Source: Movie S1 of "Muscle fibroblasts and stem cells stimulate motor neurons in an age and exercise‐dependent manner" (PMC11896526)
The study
The authors grow primary muscle stem cells or muscle fibroblasts, isolated from human thigh muscle (vastus lateralis) biopsies, together with motor neurons from embryonic day 14 rat embryos, or give the neurons medium conditioned by the muscle cells. They ask how the muscle cells affect the neurons, and whether donor age and exercise habits matter.

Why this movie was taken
It is part of a check on whether human muscle cells and rat neural tissue are compatible in one culture. It films differentiated primary human myotubes cultured with embryonic rat spinal cord explants. It is a single orange-toned view with no fluorescent marker described; it looks like transmitted light, but the imaging method is not stated. No label says which structures are myotubes and which are explant. Donor, culture age, frame interval, playback speed and scale are not given; no clock or scale bar is visible in the frames supplied.

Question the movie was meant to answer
How do human myotubes behave in the presence of rat spinal cord explants; does anything in the field move or change, and if so where and when?

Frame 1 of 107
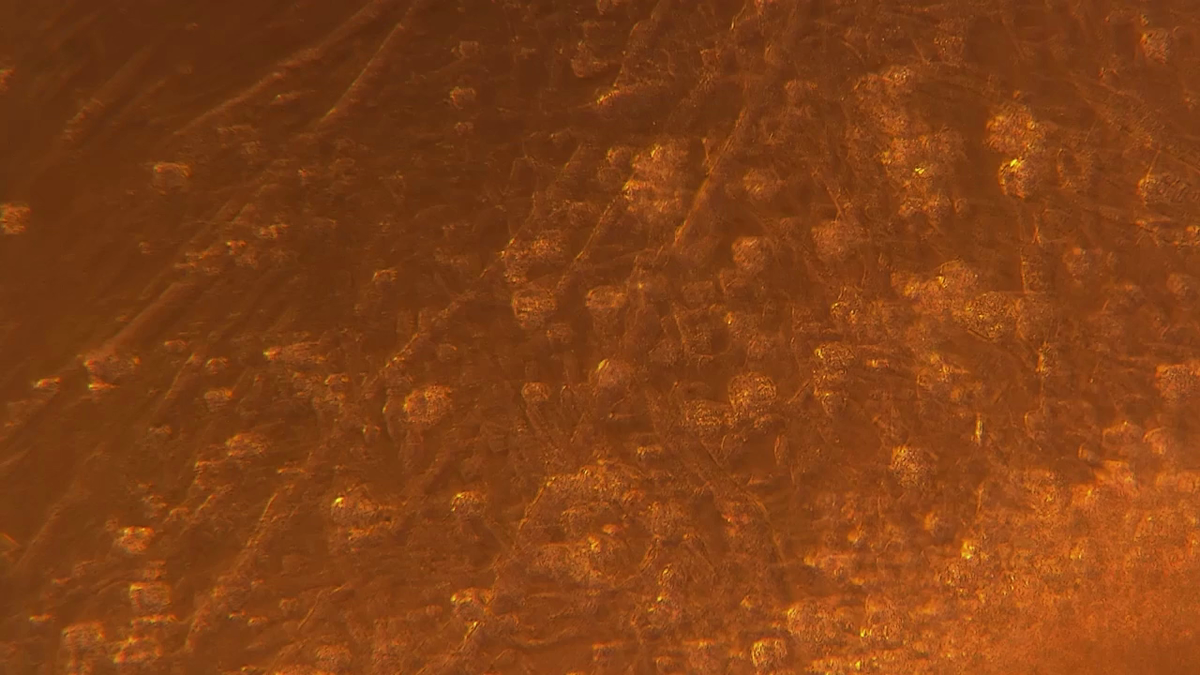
This culture puts two tissues together that normally form the motor unit: human myotubes, the multinucleated fibres made when muscle stem cells withdraw from the cell cycle and fuse, and embryonic rat spinal cord, which contains motor neurons plus interneurons and glia. In other nerve-muscle cocultures, motor axons grow out of the explant, contact myotubes and release acetylcholine; receptors depolarise the myotube, calcium leaves the sarcoplasmic reticulum and the sarcomeres shorten. Primary human myotubes cultured without nerve usually do not contract, whereas rodent and chick myotubes often twitch on their own (PMC6151842). Contraction here would therefore point toward innervation without proving it. The movie asks whether the human and rat cells coexist and whether the muscle moves.

In this first frame, long, slender, roughly parallel processes cross the culture, as expected of aligned, fused myotubes, though the thinnest could be neurite bundles or fibroblasts. Near one corner the tissue thickens into a dense, granular mass that is probably the explant or its margin, with nothing labelled to confirm it. Between the fibres lie many rounded, granular bodies, single and clumped, probably cells shed from the explant, unfused muscle cells or dying cells. The elongated cells look intact and extended, which fits a surviving coculture, but a single still cannot show contraction or synaptic contact.

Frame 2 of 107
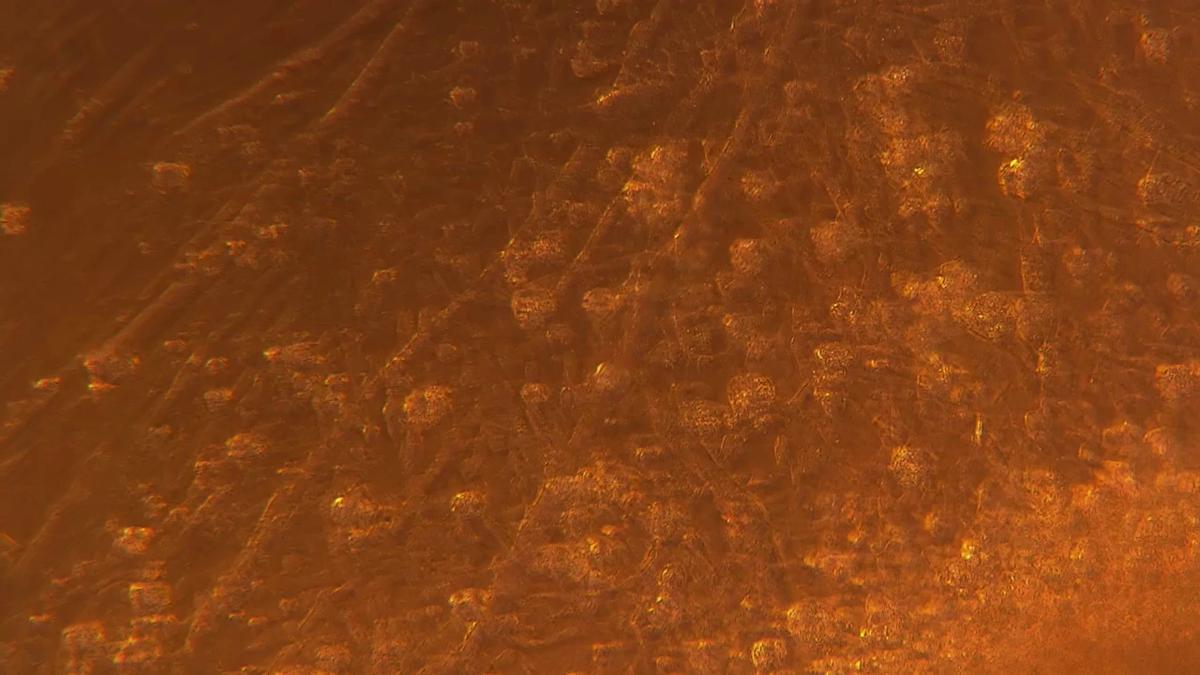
A myotube in the middle of the culture contracts abruptly, the first sign that some of the muscle here has working sarcomeres. Within one frame the lower half of an oblique fibre is drawn along its own axis toward the large granular clump. The rounded bodies on either side of it and the bright-capped body below travel the same way, by about an eighth of a body's width. Tissue near the clump moves far less, and the outlying fibres and the dense corner mass stay in place, which argues against stage drift.

The pull is therefore probably generated in the fibre's lower stretch, between the bright-capped body and the clump, where calcium-bound thin filaments let myosin shorten the sarcomeres, while the upper stretch is drawn out. The rounded bodies are probably carried passively, stuck to the fibre or to matrix around it. The speed fits a twitch better than cell crawling. Nothing labelled here shows what triggered it; in similar human-rat cocultures, contractions stop when acetylcholine receptors are blocked (PMC6151842), so motor neuron drive is plausible.

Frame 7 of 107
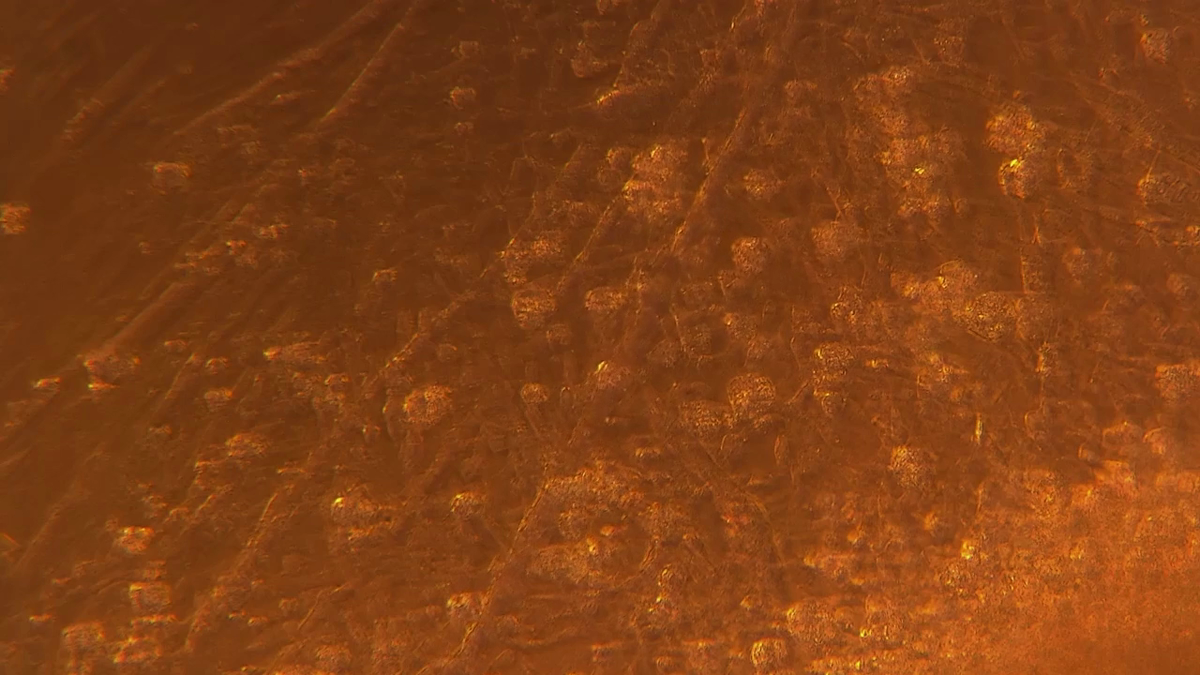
The central myotube reaches full shortening early in this interval and then relaxes. Its lower half and the bright-capped body are pulled farthest toward the large granular clump around frames 3 and 4, the body by about a fifth of its own width. From about frame 5 they slide back up the fibre axis, and by the end the fibre has recovered most of the way, the capped body only about a third.

The fibre bordering the clump and the tissue at its far end move the same way but keep going until the last two frames, so the pull reaches them later. They may be tugged through the matrix, or belong to a second unit that shortens slightly afterwards; video coding could also delay small movements. Outlying fibres and the dense corner mass hold their places.

In skeletal muscle generally, relaxation follows calcium being pumped back into the sarcoplasmic reticulum, releasing the cross-bridges, while elastic fibre and matrix recoil. That probably applies here. One cycle cannot show rhythm or establish the trigger.

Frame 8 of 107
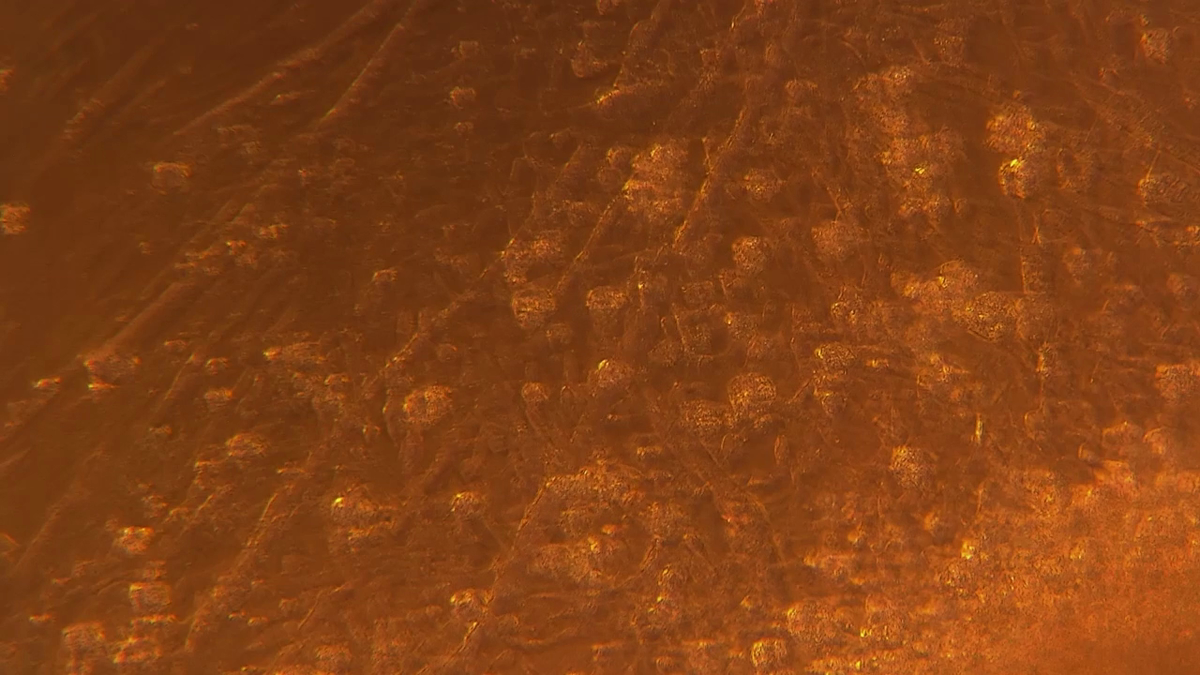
The central myotube finishes relaxing, and the whole patch is back at its resting position. Within this one frame the oblique fibre, the bodies on either side of it, the bright-capped body and the later-moving tissue beside the large granular clump all return up the fibre axis. They come back to within a small fraction of a body's width of where they began. The fibre edges sharpen as they stop moving.

Full return to the starting position shows an elastic, reversible shortening rather than tearing or crawling: with calcium probably back in the sarcoplasmic reticulum, detached cross-bridges let the stretched upper fibre and the matrix pull everything home. The last step looks abrupt partly because the video refreshes its detail here, so some of it may have happened slightly earlier. One complete cycle, from rest to shortening to rest, has now taken about seven frames. Outlying fibres and the dense corner mass still do not move, and the trigger is not shown.

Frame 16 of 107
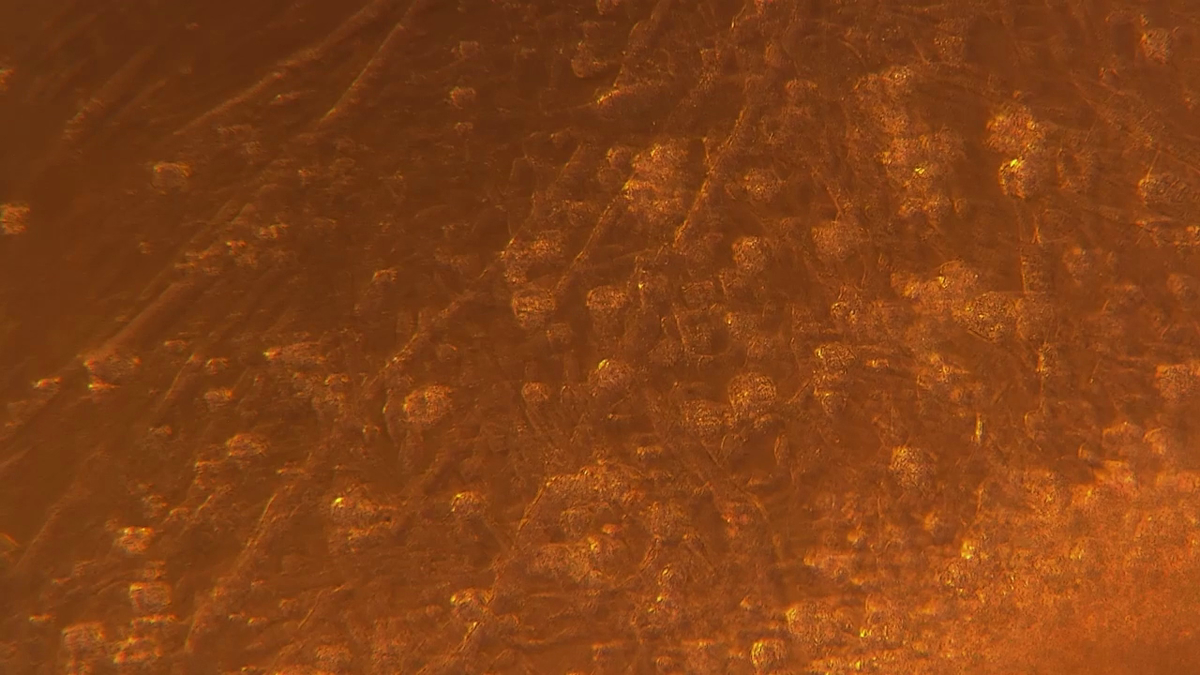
The central myotube stays at rest, while muscle elsewhere probably makes a small contraction of its own. From about frame 11 the lower end of a long fibre on the side of the culture away from the explant slips a little along its axis. At the same moment a slender process and rounded bodies just outside the presumed explant are drawn slightly away from it. Both hold through about frame 15 and have partly returned by the end. The oblique central fibre and the tissue around the clump do not join in.

The two moving sites are far apart, with still tissue between them, yet they start together. That fits a shared motor neuron input to separate myotubes better than one fibre tugging the other, though a pull through matrix out of focus remains possible. It also means that different parts of this muscle layer can be active at different times: calcium is probably low in the central fibre while it is raised in the others. The displacements are small, and one such event is thin evidence for a common drive.

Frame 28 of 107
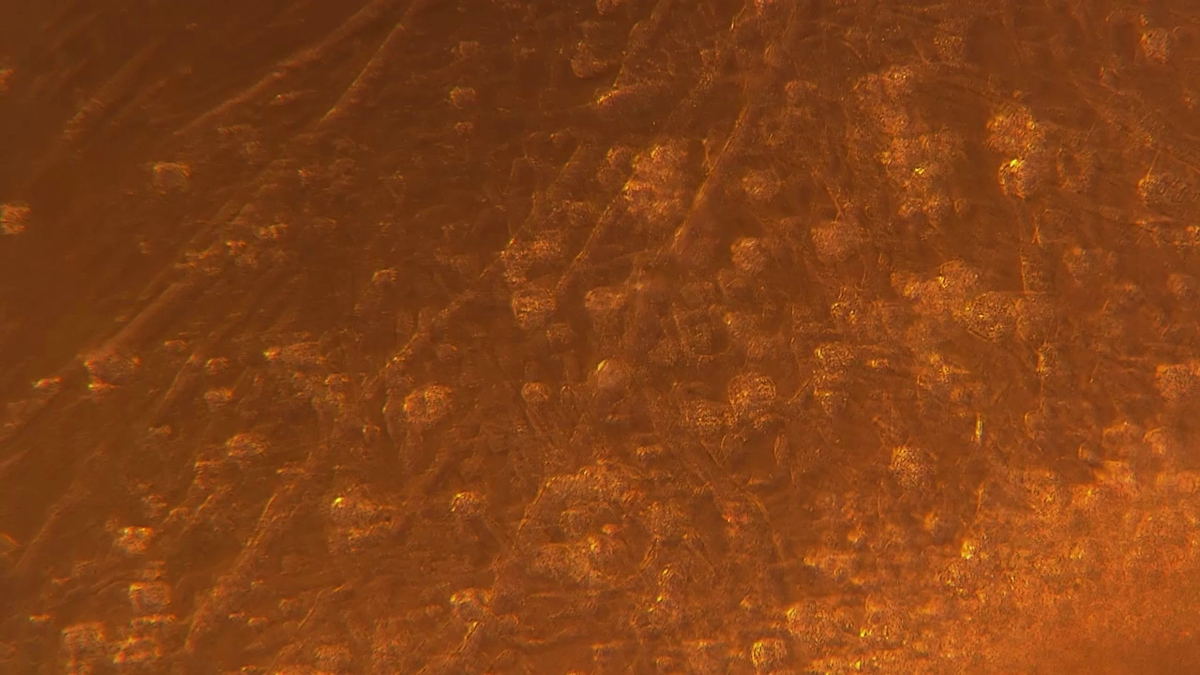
The central myotube begins a second contraction at the end of this interval, after a rest lasting most of it. The small displacement left beside the presumed explant and at the end of the long outer fibre fades over the first several frames, and then nothing moves beyond flicker. In the last frame the fibre's lower part and the bodies beside it abruptly smear and slip slightly along the fibre axis toward the large granular clump. That is the same direction as the first contraction. The bright-capped body has hardly moved yet, and the clump, the outlying fibres and the dense corner mass stay in place.

A quiet spell broken by a sudden local jerk fits an all-or-none membrane spike releasing calcium throughout one fibre, with neighbouring bodies dragged along. The smear is probably fast motion during the exposure, with some video smoothing. The same site moving the same way suggests the same contractile unit firing again, about 26 frames after its first onset. Either motor neuron input or the fibre's own depolarisation could set that gap.

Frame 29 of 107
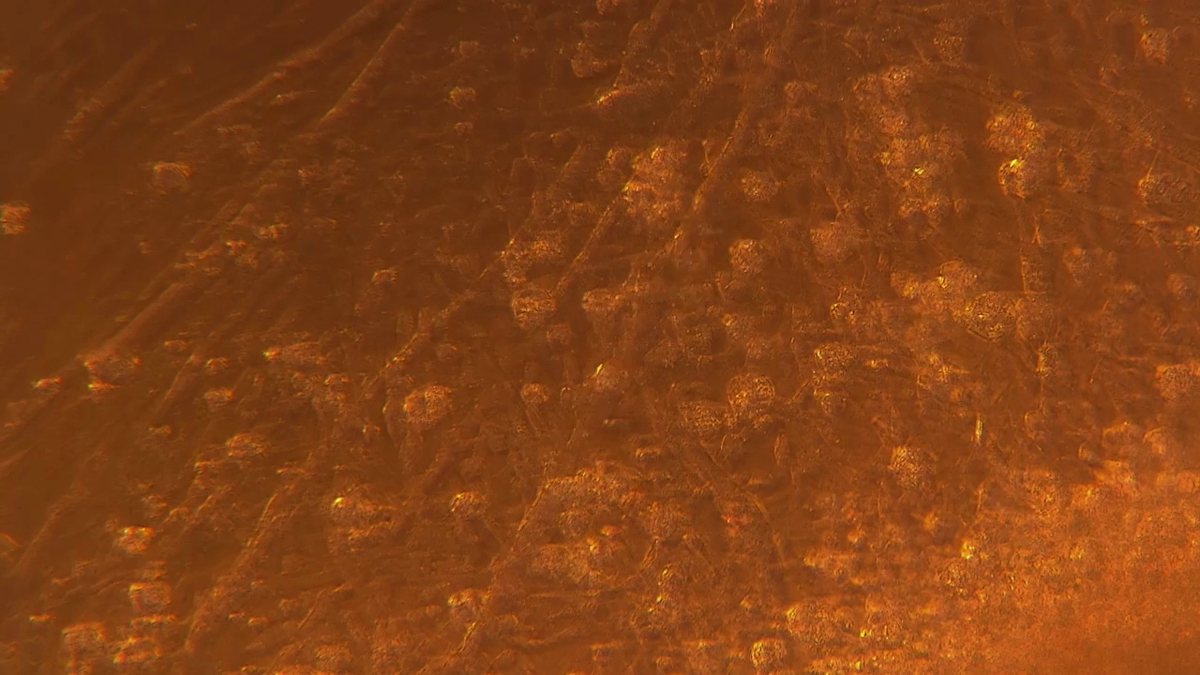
The central myotube completes most of its shortening within this one frame. Its lower half and the bodies flanking it are pulled along the fibre axis toward the large granular clump by more than a tenth of a body's width. The bright-capped body, nearly still a frame ago, is now carried almost a fifth of its own width the same way. The clump itself and the fibre along its border follow only slightly, and the outlying fibres and dense corner mass hold still.

The pattern closely matches the first contraction: large displacement in the fibre's middle, falling steeply between the capped body and the clump. That probably marks the stretch whose sarcomeres shorten, with calcium re-engaging its cross-bridges, while the fibre above is stretched. Such a faithful repeat argues for the same contractile unit. The slight movement near the clump is again probably tugging through the matrix. The trigger remains unseen, whether neural or from the myotube itself.

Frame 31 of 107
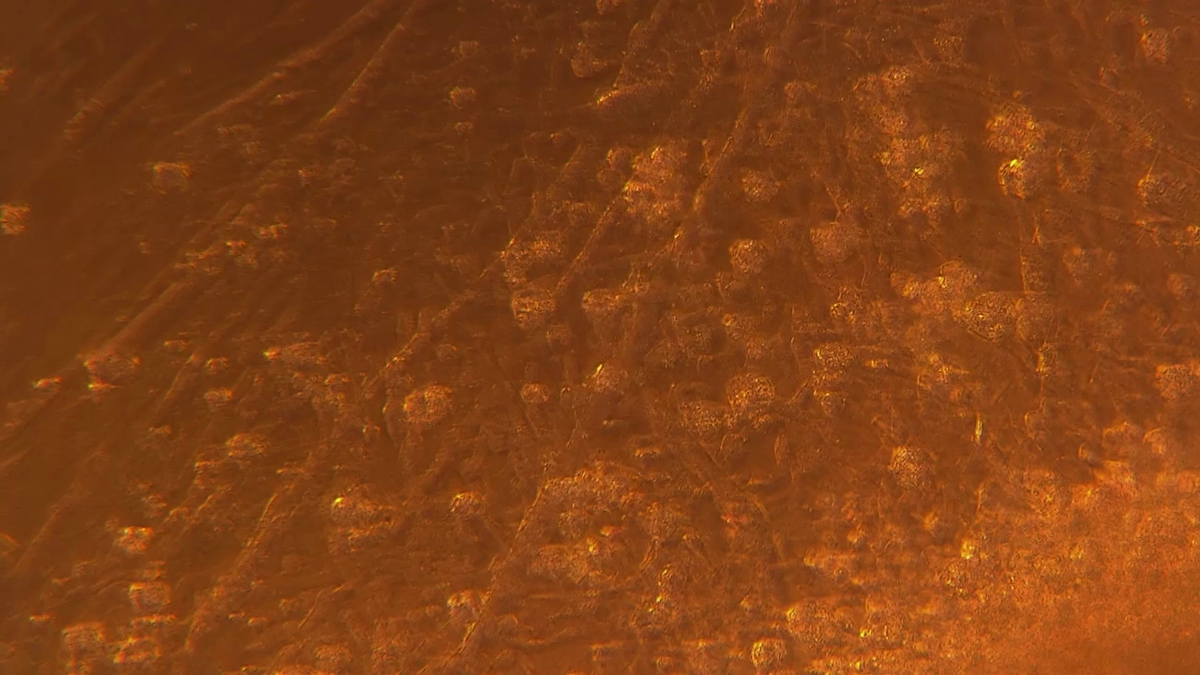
The central myotube holds its shortening over these two frames. The oblique fibre, the bodies beside it and the bright-capped body stay displaced toward the large granular clump, near the same extent as in the first contraction, and do not yet return. The tissue along the clump's border creeps a little farther in the same direction, so the pull is still spreading into it, as it did late in the first contraction.

The plateau fits calcium staying high enough for cross-bridges to keep cycling while the stretched upper fibre and matrix balance their force. Reaching a similar limit both times suggests an all-or-none response working against the same elastic load. Without the frame interval, this cannot be called a single twitch or a short burst of fused ones. The outlying fibres and the dense corner mass do not take part.

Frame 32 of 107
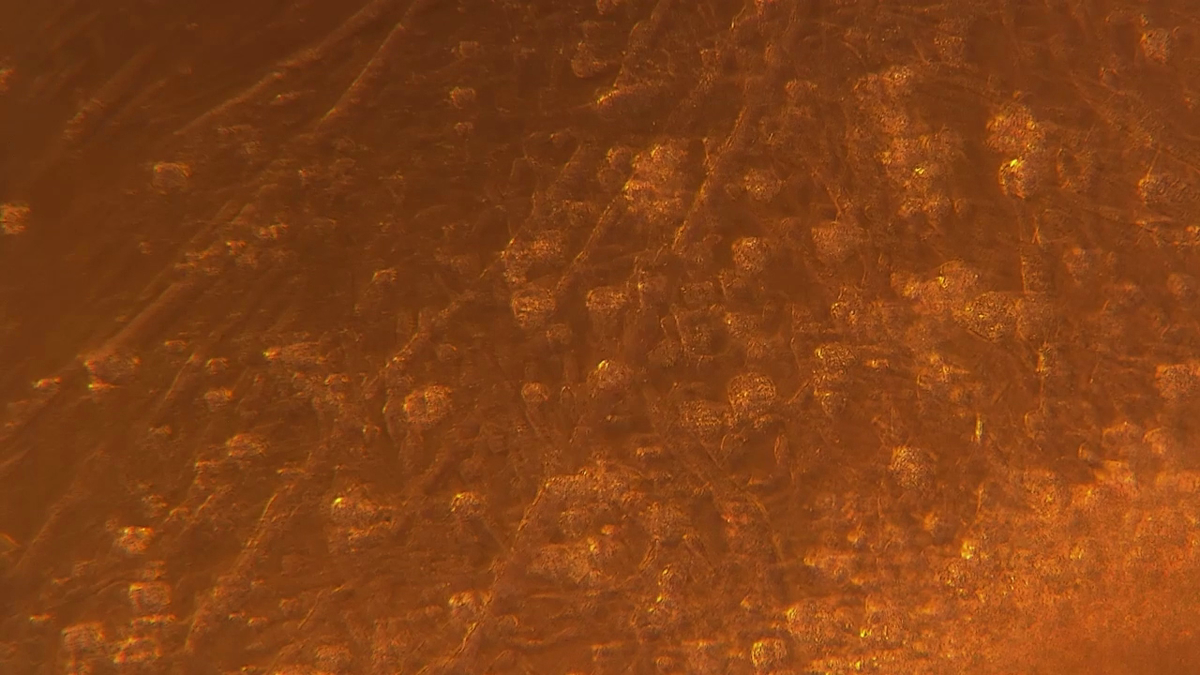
The central myotube relaxes, with most of the return seen within one frame. The oblique fibre and the bodies flanking it spring back up the fibre axis to almost their resting places. The bright-capped body recovers about three quarters of its displacement. The tissue beside the large granular clump returns least, in keeping with its later movement.

This is the reverse of the pull, over the same path, and it completes a second reversible cycle at the same site. Calcium is probably being pumped back into the sarcoplasmic reticulum, so cross-bridges detach and the stretched fibre and matrix recoil. A video refresh coincides with this frame and probably makes the return look more abrupt than it was; it also sharpens the fibre's lower edge. The cycle has taken about four frames plus a small remainder, somewhat shorter than the first. The outlying fibres and dense corner mass hold still, and nothing yet separates neural from spontaneous triggering.

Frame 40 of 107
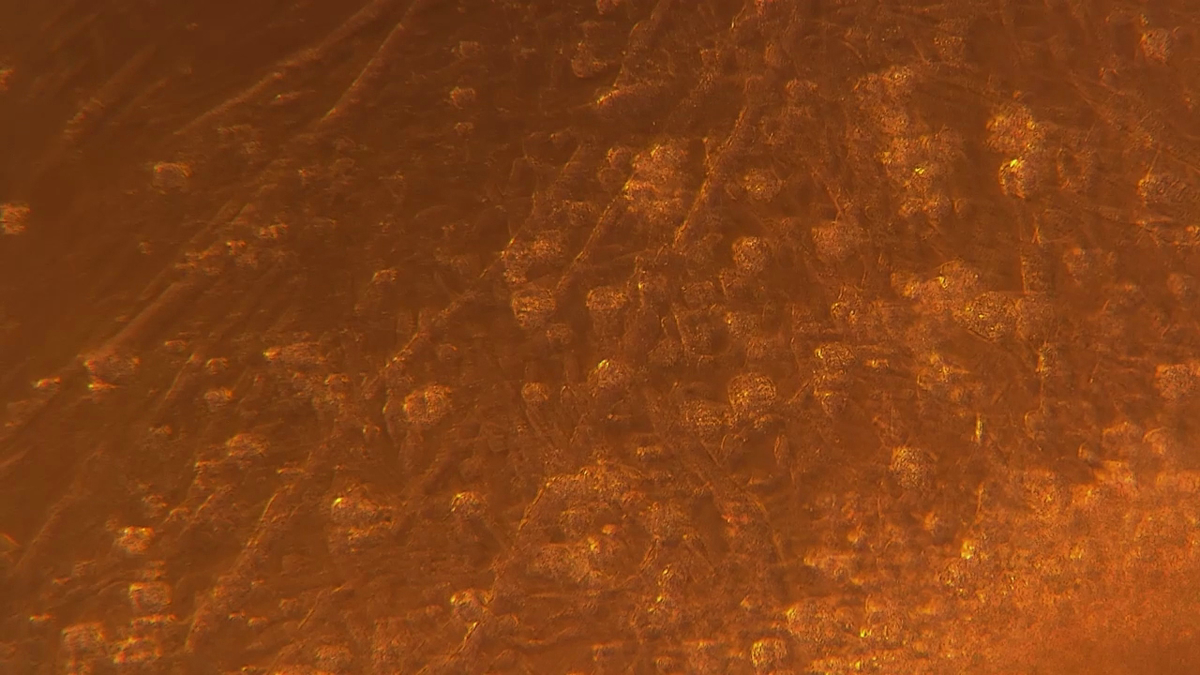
The central myotube completes its relaxation and then rests. The bright-capped body and the tissue beside the large granular clump creep back over the last small part of their displacement, slowing as they go. By the end they sit close to where they were before the contraction. The oblique fibre itself shows no new stroke, and no separate movement appears in the clump-side fibre, the outlying fibres or the dense corner mass.

A fast return followed by a slow tail fits elastic recoil of fibre and matrix damped by the surrounding material, with the last calcium probably being cleared and few cross-bridges still attached; small corrections by the video could contribute to the tail. The bodies come home without visible loss of position, which means that they remain attached and the fibre is not visibly damaged by contracting. The muscle now appears ready to fire again if its membrane is depolarised.

